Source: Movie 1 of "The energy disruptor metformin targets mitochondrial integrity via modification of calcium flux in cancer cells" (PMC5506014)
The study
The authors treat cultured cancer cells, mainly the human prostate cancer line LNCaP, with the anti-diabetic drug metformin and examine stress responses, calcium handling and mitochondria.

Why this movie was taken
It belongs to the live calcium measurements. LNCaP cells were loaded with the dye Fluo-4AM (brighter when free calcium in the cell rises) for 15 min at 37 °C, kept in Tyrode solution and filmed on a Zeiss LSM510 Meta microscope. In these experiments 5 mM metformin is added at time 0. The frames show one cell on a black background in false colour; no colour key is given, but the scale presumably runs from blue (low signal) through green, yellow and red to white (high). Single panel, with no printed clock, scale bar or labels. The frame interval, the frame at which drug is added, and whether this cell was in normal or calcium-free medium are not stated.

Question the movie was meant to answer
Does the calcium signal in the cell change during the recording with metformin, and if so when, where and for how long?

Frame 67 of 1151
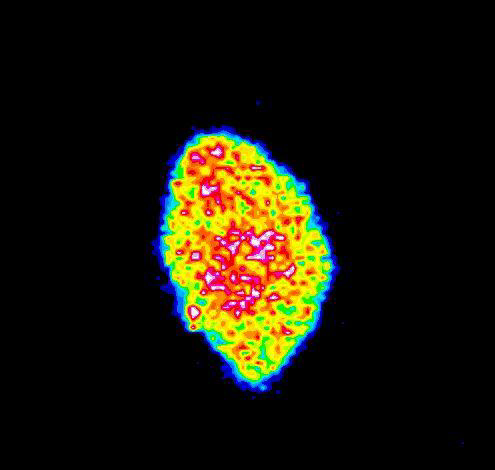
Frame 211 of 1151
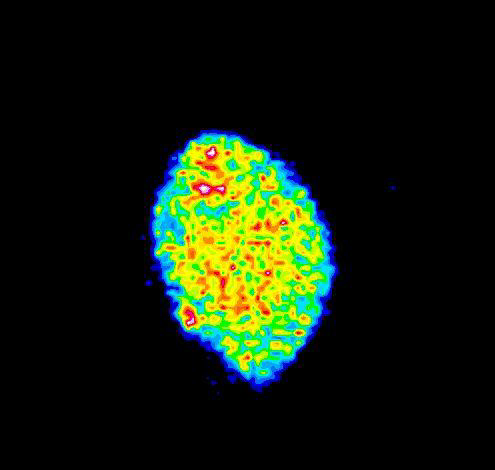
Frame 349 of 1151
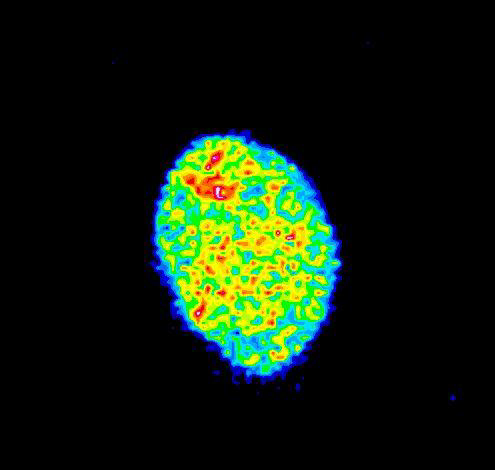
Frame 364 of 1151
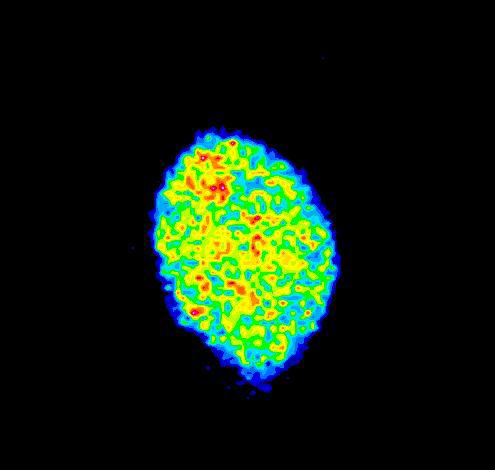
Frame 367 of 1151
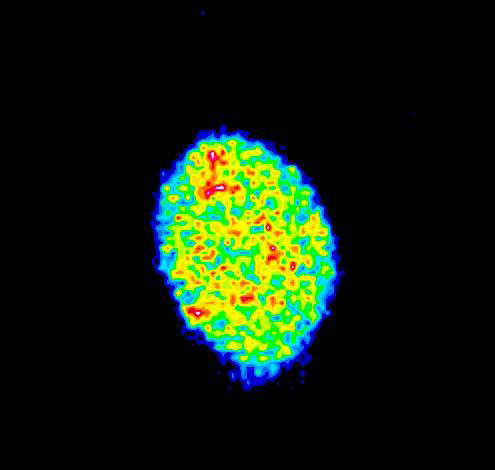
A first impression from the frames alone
The cell contracts with the early calcium rise but not when the late rise reaches the same signal. Frames: during the early transient the outline pulls in (about 13% of area by the notes' measurement) and then partly re-expands. The slow rise passes the first peak's signal near frame 970 and goes higher, but the outline shows no matching contraction; length and width change only gradually or jitter. Established: calcium-calmodulin activates myosin light chain kinase, and contraction needs ATP. Inference: contractility may respond to the rate of rise, may have been desensitised, may lack ATP late on, or the late signal may not be free calcium (dye conversion, for example). A focus change during the early event could also mimic contraction. The same reporter level with two mechanical outcomes is a contrast that the background does not explain.

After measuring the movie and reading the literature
Cell shrinks at drug addition, not later
In one filmed cancer cell the outline abruptly pulls in as its calcium dye first brightens, yet it is hardly smaller when the dye later reaches the same brightness; the paper already plots this contrast, and its inhibitor-treated cells shrink similarly without the dye rise.

First, what is missing: there is one filmed cell, no other movie, and no mock addition, z-stack, volume dye, myosin or ATP readout. The contrast is measured; its cause is not.

The observation is sound for this cell (1 of 1). I turned the false colour into a palette index and set the outline relative to the cell's own brightness. In controls, 30% brightening left area within 0.1%, and a synthetic shrink was recovered. From about frame 61 the outline pulls in with the Fluo-4 rise; their order cannot be resolved. Area falls to 0.86, against 1.2% baseline scatter, then recovers over some hundreds of frames. When the slow rise reaches the same interior signal (frames 893-959), area is 0.98 instead of 0.87.

Some measurements soften this. The cell centre is still below its early brightness at that point. Area falls another 4-7% during the slow rise and correlates with it, and the long axis ends shorter than in the early event. However, that shortening began while signal was falling and runs at a fairly steady pace, so I read it as slow rounding.

The proposed meaning is not supported. It assumes that calcium drove the early contraction. Figure 1C plots cell area beneath fluorescence, as means of at least 30 cells by its legend: an early drop of about a fifth, then a nearly flat line while fluorescence climbs. With 2-APB the burst is absent apart from a small shoulder, yet area makes a similar, steep drop. The early step thus occurs in 2 of 2 arms, only one of which has the burst. My inference is that adding the drug, by solution exchange, a concentrated bolus or a direct effect, retracts or shrinks the cells once. 2-APB is unselective, so this is not proof.

Focus is the main technical rival. The loss is one-sided and the granule dims under heavy smoothing. Against that, edge width is unchanged at 10 px and the granule stays sharp while moving inward with the edge. Small defocus or a changed section remains possible.

Shrinkage also concentrates dye, so part of the early burst could be concentration; the 2-APB arm argues against this being the whole story.

The source plots the contrast but does not interpret it in the text read; the supplement is silent. Shrinkage at solution change is described in corneal cells, perhaps from pipetting, and calcium responses occur in mechanically stressed A549 cells. The finding is real but already plotted, and contractile uncoupling is unlikely. A vehicle addition filmed in z-stacks with a calcium-insensitive dye would settle it.

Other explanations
(1) Calcium-myosin contraction that responds to rate of rise, desensitises or lacks ATP late: about 15%. For: simultaneous onset, overlapping recovery, a 4-7% late area loss that tracks signal. Against: similar area step in 2-APB without a comparable rise. 
(2) Focus step or tilt at addition as main cause: about 12%. For: the loss is one-sided; under heavier smoothing the granule dims from 240 to 165-190 and stays dim; a jolt would affect both arms of Fig 1C. Against: edge width unchanged, granule still sharp (peak 246 v 249-251) and carried inward with the edge; blur does not shrink the outline. Weak points: the palette saturates at the granule and blur of 2 px would be missed. A section change at equal sharpness is not excluded. 
(3) Threshold or brightness artefact: under 2%. 
(4) Early 'burst' partly dye concentrated by shrinkage: about 20% as a substantial contributor, compatible with the best reading and so outside the sum. For: area 0.87 gives about 1.23-fold if volume scales as area^1.5, near 1.20 in palette units. Against: the centre rises more; in 2-APB a similar area loss gives no comparable rise. 
(5) Late signal not free calcium: not testable with one non-ratiometric dye, and not needed.

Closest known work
Nearest: PMC5506014, the source (opened). Same experiment, same area and fluorescence curves; what is left is only the single-cell measurement and the remark that the 2-APB arm argues against calcium-driven contraction. 
PMC10380586 (passages opened): corneal epithelial cells; hyperosmotic stress gives shrinkage and calcium transients, and cells 'shrank rapidly at the beginning of the solution change, which may have been stress-induced or due to manual pipetting'. Same: abrupt shrinkage at solution change. Differs: cell type, stimulus, volume read from calcein brightness, no late rise. 
PMC4804238 (passages opened): dynamic hypertonic/hydrodynamic stress raises calcium-dye signal in HL-60 and A549 cells; a diameter change is shown, with a calcein control for dye enrichment. Same: shape change with calcium signal. Differs: microfluidic evaporation, no drug.

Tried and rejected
Brightness-dependent outline: rejected by relative thresholds and controls. Blur as source of area loss: rejected in simulation; edge width unchanged. An earlier edge-width test on two image lines was inconsistent (for example left edge 17.6 to 9.4-12 px) and averaged unequal frame numbers, so a check replaces it. Pure drift: rejected, no compensating outward shift on the right. Order of area and signal: unresolved. A late area step in proportion to signal: not found, only a slow 4-7% loss. Second upper landmark and distance test: not tracked reliably. Literature searches returned no other paper on metformin with simultaneous calcium and cell area; this covers titles and abstracts only.

